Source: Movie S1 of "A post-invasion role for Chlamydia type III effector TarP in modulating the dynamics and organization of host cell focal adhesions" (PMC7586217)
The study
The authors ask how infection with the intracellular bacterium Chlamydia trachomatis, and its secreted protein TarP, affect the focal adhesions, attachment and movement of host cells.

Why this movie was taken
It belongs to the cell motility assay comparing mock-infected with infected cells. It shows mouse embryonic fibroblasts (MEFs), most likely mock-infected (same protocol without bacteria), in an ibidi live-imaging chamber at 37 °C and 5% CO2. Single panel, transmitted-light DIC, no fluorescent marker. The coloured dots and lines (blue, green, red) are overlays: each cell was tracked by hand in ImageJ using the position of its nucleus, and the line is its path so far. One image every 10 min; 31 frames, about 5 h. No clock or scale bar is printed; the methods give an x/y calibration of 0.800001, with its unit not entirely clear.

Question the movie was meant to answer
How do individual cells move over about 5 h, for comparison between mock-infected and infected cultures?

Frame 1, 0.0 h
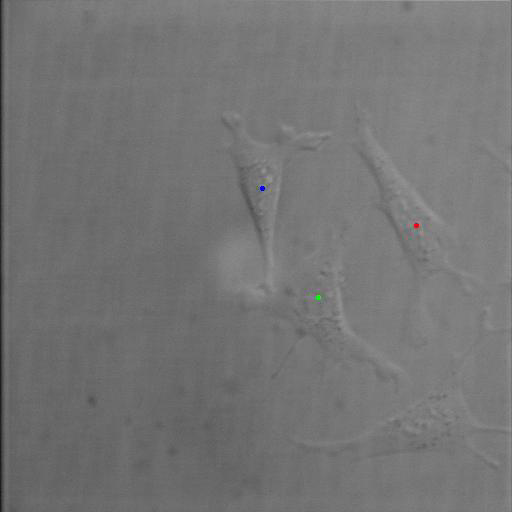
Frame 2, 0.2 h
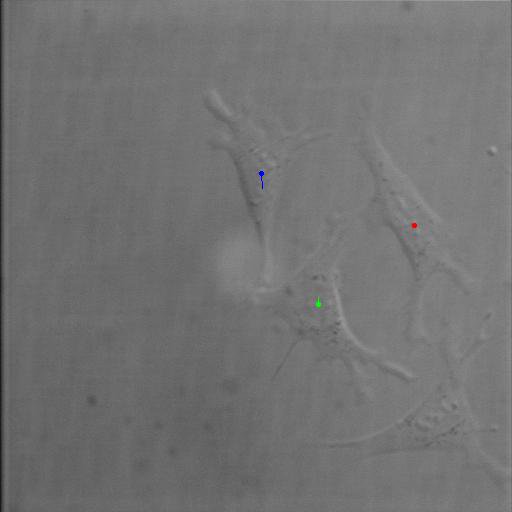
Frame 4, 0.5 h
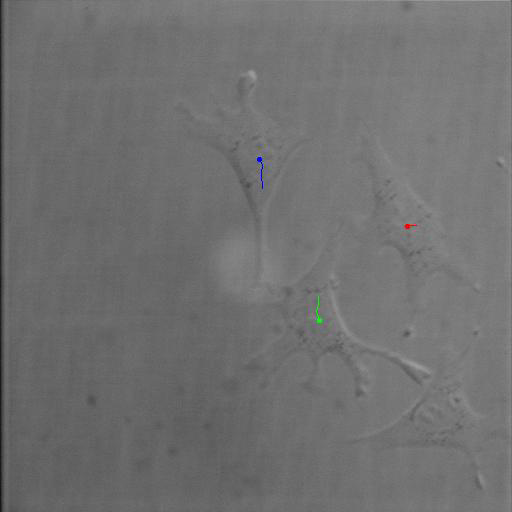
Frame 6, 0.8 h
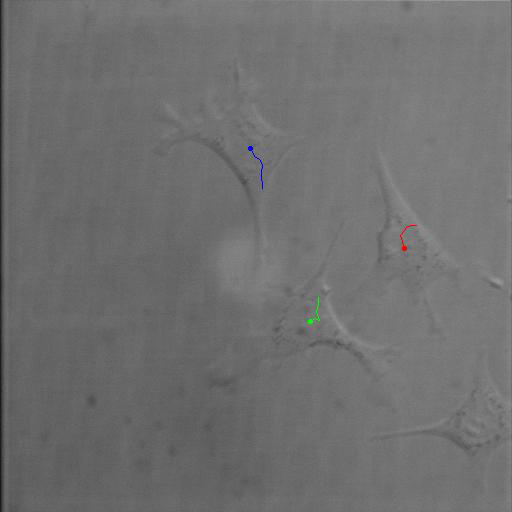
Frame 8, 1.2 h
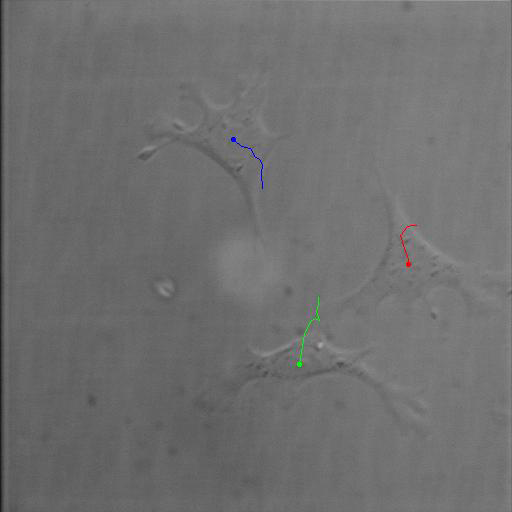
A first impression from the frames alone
All three tracked cells curve in the same rotational sense. Seen: as displayed, each path bends net counter-clockwise. The wedge cell heads up, left, down, right and up again in a nearly full loop. The spindle cell heads left, then down, then right until tracking stops. The multipolar cell heads down, then curves right, with a small opposite kink at the end. The notes treat the wedge loop as one cell's behaviour and never compare turning sense. Established: the actin cytoskeleton of isolated adherent cells, including fibroblasts, can swirl with a fixed handedness, so a cell-intrinsic turning bias is conceivable. Inference: a weak chiral bias could make a control cell loop and lower its displacement-to-path ratio without any change in speed. Such a bias would confound directionality comparisons with infected cells. Three cells turning alike by chance is quite likely (1 in 4 if each sense is equally likely), and neighbours or footprints could also steer them.

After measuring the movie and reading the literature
Shared turning in three cells is unproven
Three mouse fibroblasts in this movie all curve counter-clockwise, but two control fibroblasts in a sister movie end up turning clockwise, one after switching direction, so a built-in turning direction common to these cells is not supported, although a weak bias in the untransfected cells is not excluded.

The tests that cut against my reading come first. In Fig. 8 the eight mock cells lean counter-clockwise: 5 of 8 by net turn (p = 0.16), 6 of 8 by enclosed area (p = 0.047). They also differ nominally from the nine vector cells, of which 1-3 are counter-clockwise (p = 0.012-0.080). These readings are by eye, made after seeing the data, compare 5 h with 10 h, and count cells from one field as independent. They keep a weak bias of untransfected cells open; they do not show one.

The observation itself is correct. 3 of 3 tracked fibroblasts bend counter-clockwise as displayed: the wedge cell about 350 degrees, the spindle cell 86-143 and the multipolar cell 50-87. The last depends on ignoring a pause and a final kink. A texture centroid gives the same signs and the static background does not drift. Three alike happens one time in four.

The reading of it, a handedness that control cells share, is not supported. In the vector-control movie 0 of 2 cells are net counter-clockwise (about -420 and -100 degrees), and the two movies have the same image orientation. The five control cells average +2 degrees with a standard error of 131. All 17 control tracks in Fig. 8 pool to no common sense (p = 0.57 or higher). Over the first 5 h of the vector movie, its two cells turn opposite ways, and one later reverses. In that cell at least, turning sense is not fixed.

What is seen is that fibroblasts can follow one curve for hours, in either sense. Such a loop lowers straight-line distance without lowering speed whichever way it turns. The paper also reports velocity, which falls 1.5-fold on infection. Why a cell holds its curve is untested. Contacts may set early headings, but the wedge cell made most of its loop with no visible near neighbour; footprints cannot be judged in DIC.

The infected and LDVBD movies cannot test the idea, because those cells hardly move.

Fig. 8 plots these very paths and Fig. S5 the vector loops, but turning sense was not found in the passages searched. The nearest paper opened, PMC9922260, reports handed actin swirling in confined single cells. Nothing new is shown here. The remaining question, whether free untransfected MEFs turn with a weak bias (about 8%), needs raw coordinates from many sparse cells in several fields.

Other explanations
(a) Chirality shared by all control MEFs: about 2%. 3 of 5 movie cells CCW; pooled tracks centred near zero. (b) Bias of untransfected MEFs that is lost or reversed by transfection: about 8%. For: mock lean and nominal mock-vector difference above. Against: net-turn p = 0.16 in mock; vector alone p = 0.055-0.40; at a matched 5 h the two S3 cells split 1 to 1. (c) A cue shared within a field: about 3%. For: 5 of 5 cells agree with their field-mate(s) in S1 and S3 over the whole movie (p = 0.125, inference). Against: the S3 pair disagree over the first 5 h. Not otherwise testable. (d) Contacts or own footprints setting the shared sense: about 4%. Early contacts seen (frames 1-14); most of the blue loop was made with no visible near neighbour (blue-green dots at least about 250 px apart from frame 10). Footprints untested. (e) Drift, tracking or display artefact: about 1%. One cell keeping one sense: blue's 354 deg has p about 0.015 under independent symmetric turns, but the cell was picked for its loop.

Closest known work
Nearest opened: PMC9922260 (passages): single cells on circular islands show anti-clockwise actin swirling, and its introduction cites left-right asymmetry of cell migration. Same idea; differs in confined cells and actin rather than free nuclear paths. PMC12387757 (passages): nuclei of isolated non-migrating Caco-2 cells rotate clockwise; it cites chiral single cells including human fibroblasts. PMC8257581 (passages): footprints on micropatterns bias later paths, a handedness-free route to loops. Abstract only, not opened: PMC6432717 (fibroblast swirling), PMC10942803 (C2C12 bias on rings). Left as new: nothing shown; only the untested question of turning sense in free MEFs, which my searches did not find measured.

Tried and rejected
Mirroring of S1 against S3: rejected. Absolute handedness on the dish: not testable, no mirror calibration. S2 and S4 cells: sense undefined. Infected Fig. 8A: four longer tracks readable of those plotted, net turns +109, -16, -10, -402 deg, the last unreliable because of a 178 deg reversal; the rest are tangled. Vector Fig. 8B: the remaining six of nine tracks were read on a second pass; two pairings at a crossing were both tried, one track (ending at 53, -19) changes sign between measures because of a reversal, and one start is hidden in a tangle. Small-spacing turn sums: unstable near reversals. My earlier wording, that the mock lean was unremarkable at p = 0.16, is withdrawn: signed area gives p = 0.047.

